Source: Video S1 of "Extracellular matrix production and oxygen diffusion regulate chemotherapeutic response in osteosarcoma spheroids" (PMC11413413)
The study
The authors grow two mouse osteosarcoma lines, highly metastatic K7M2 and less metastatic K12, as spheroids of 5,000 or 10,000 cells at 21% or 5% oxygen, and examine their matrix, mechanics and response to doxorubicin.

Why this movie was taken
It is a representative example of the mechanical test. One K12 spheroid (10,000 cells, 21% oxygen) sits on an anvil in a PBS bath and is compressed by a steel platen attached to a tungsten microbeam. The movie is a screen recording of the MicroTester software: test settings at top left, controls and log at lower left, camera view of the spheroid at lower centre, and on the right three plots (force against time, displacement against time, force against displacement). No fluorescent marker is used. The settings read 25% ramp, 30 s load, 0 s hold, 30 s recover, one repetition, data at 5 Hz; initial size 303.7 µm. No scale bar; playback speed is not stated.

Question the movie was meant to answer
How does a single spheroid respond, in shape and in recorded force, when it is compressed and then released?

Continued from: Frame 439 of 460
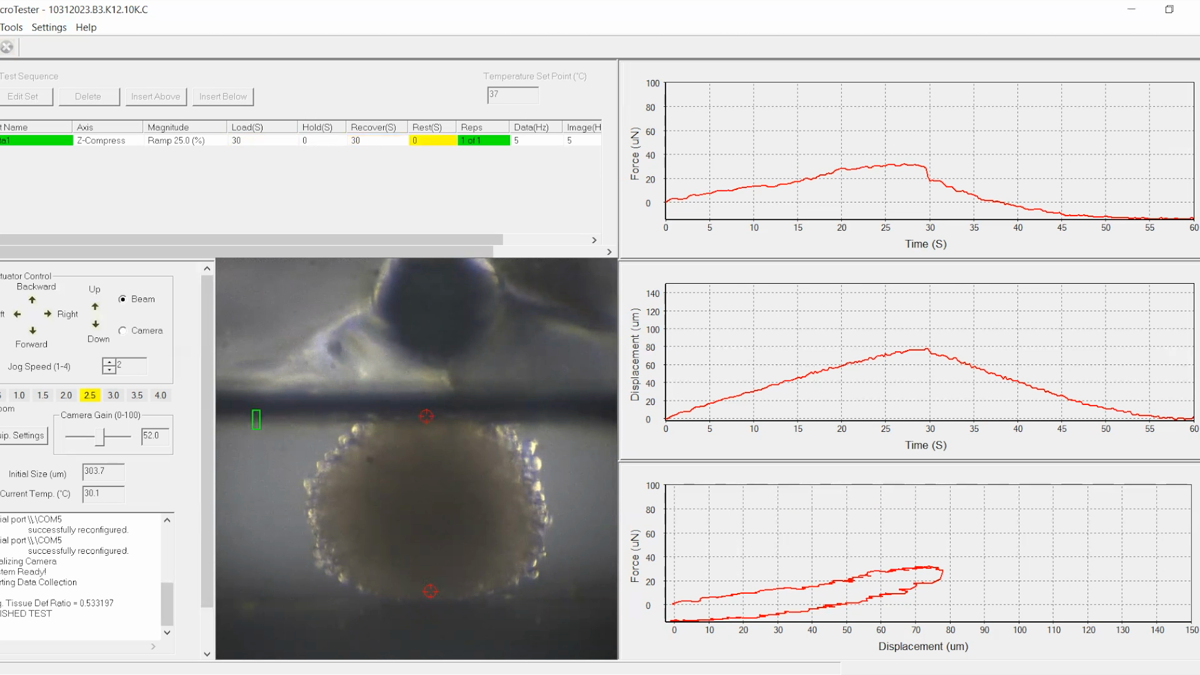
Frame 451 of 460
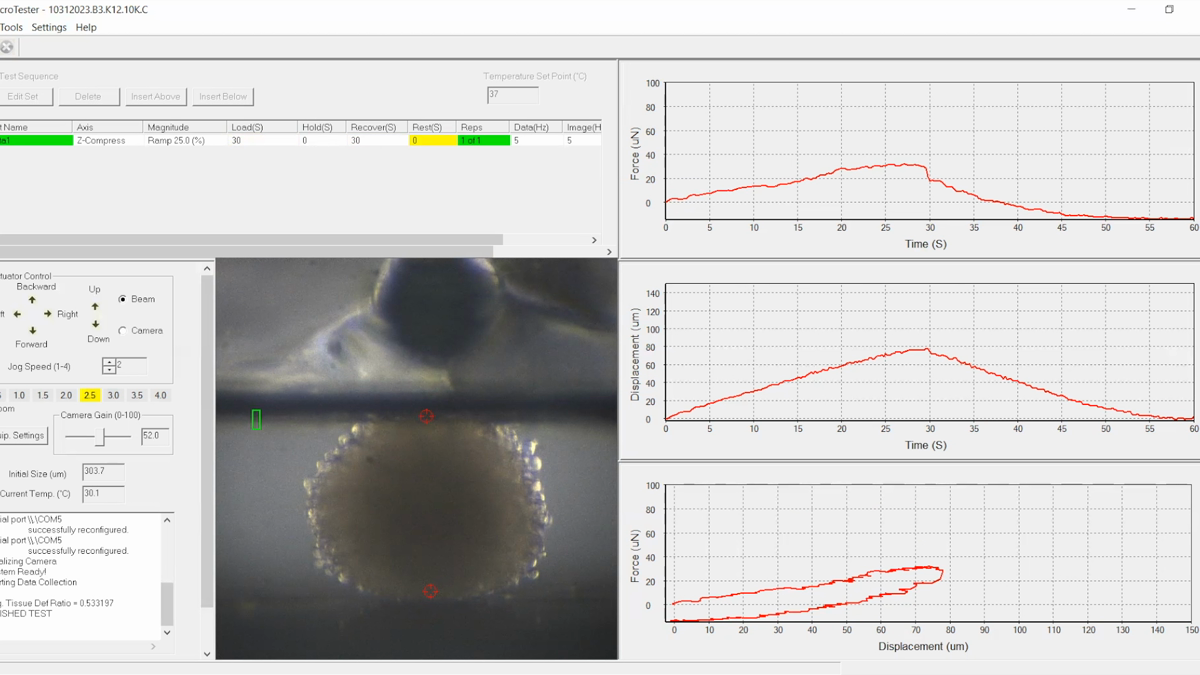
The spheroid did not visibly change after the test ended. Its height, rounded shoulders and attached flank cells are as before, and the top still appears to meet the platen. The plots have stopped at 60 s, so any force it now exerts is no longer recorded.

This stability suggests that most of the shape recovery was over by the end of the ramp. The equator stays within about 1% of its resting width, having bulged by about 5% and returned, and it does not narrow further now. Slow return of fluid or rearrangement of cells may continue unseen, because the stationary platen and anvil limit changes in height. The tissue also does not sag or pull away from the platen, but a resting spheroid and one held up by adhesion would look much alike here. The final force of about −13 µN therefore stays unexplained: a baseline shift or a lasting pull are both possible, and only lifting the platen clear would tell them apart.

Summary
A K12 spheroid is a cohesive tumour tissue. Cell cortices, adhesions and matrix probably store elastic energy, while cell rearrangement and fluid movement dissipate it. At rest it held its shape. Over the 30 s ramp it shortened by about 78 µm, or 26%, and pushed back with force rising unevenly: about 13 µN at 9.5 s, 31 µN at 25.5 s, and a peak of about 32 µN near 27 s, with a slight decline before reversal. Resistance averaged about 0.4 µN per µm, with no sustained stiffening. The ball became a drum: its equator bulged by about 5%, and the tissue near its base spread by about 15% as both shoulders flattened.

At reversal force fell by about 11 µN within 0.8 s, then declined in steps. It crossed zero near 38 s, when the spheroid was still about 16% compressed, and reached about −6 µN by 41.5 s and −13 µN by 60 s. Meanwhile the tissue followed the platen back to nearly its starting height, its shoulders re-rounded, and its equator narrowed to within 1% of its resting width. Flank cells stayed attached and no tear appeared. The whole cycle is too brief for growth or new matrix to matter.

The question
The spheroid flattens between platen and anvil with a modest bulge, resists with about 32 µN at peak, then regains nearly its starting shape. Force is much lower during release than during loading at the same shortening, so its response looks viscoelastic. The movie answers this partly. Shape is clear: compare frames 1, 232 and 451. The force course is also clear in frames 208, 257, 306 and 451, but its meaning is not. Just over a fifth of the loading work was returned before force reached zero. If the whole drop at reversal were an instrument offset, that share would be more than half. Some loss would probably remain either way, but its size cannot be measured here. Contact with the platen also prevents separating free recoil from upward pulling. One spheroid cannot represent K12 or be compared with K7M2.

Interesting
First, the outline nearly retraced its path while the force did not: the equator was about 2% wider than at rest when the tissue was shortened by roughly 40 µm, on both loading and release. If the force loop is real, it more likely reflects internal stress relaxing than a lag in visible shape. Confidence is moderate for the shape and low for the cause. In breast tumour spheroids, creep after a sudden squeeze has a time constant of about 4 s (PMC5699838), so relaxation during a 30 s ramp is plausible. Ramps at several speeds, with a hold at peak, would test this.

Second, the equator widened by only about 5%, against about 16% expected at peak for uniform, constant-volume deformation. Filling of the shoulders and base explains part of the gap. Fluid leaving between cells, or bulging toward the camera, could explain the rest; the core also blocked slightly more light at peak. Confidence in fluid loss is low. Imaging in three dimensions with a tracer dye in the fluid would test it.

Third, negative force may mean that cells or matrix stick to the platen, but a baseline shift looks likelier: the final offset is close in size to the drop at reversal, and the tissue showed no neck. Confidence is low to moderate. Lifting the platen clear, running an empty cycle and repeating with a non-adhesive coating would distinguish these.

Fourth, loosely set surface cells stayed attached through about 26% compression, suggesting adhesions stronger than their rounded look implies. Confidence is high for visible cells, low for the mechanism. Repeating with calcium chelation, integrin blockade or collagenase, and counting shed cells, would test which attachments matter.

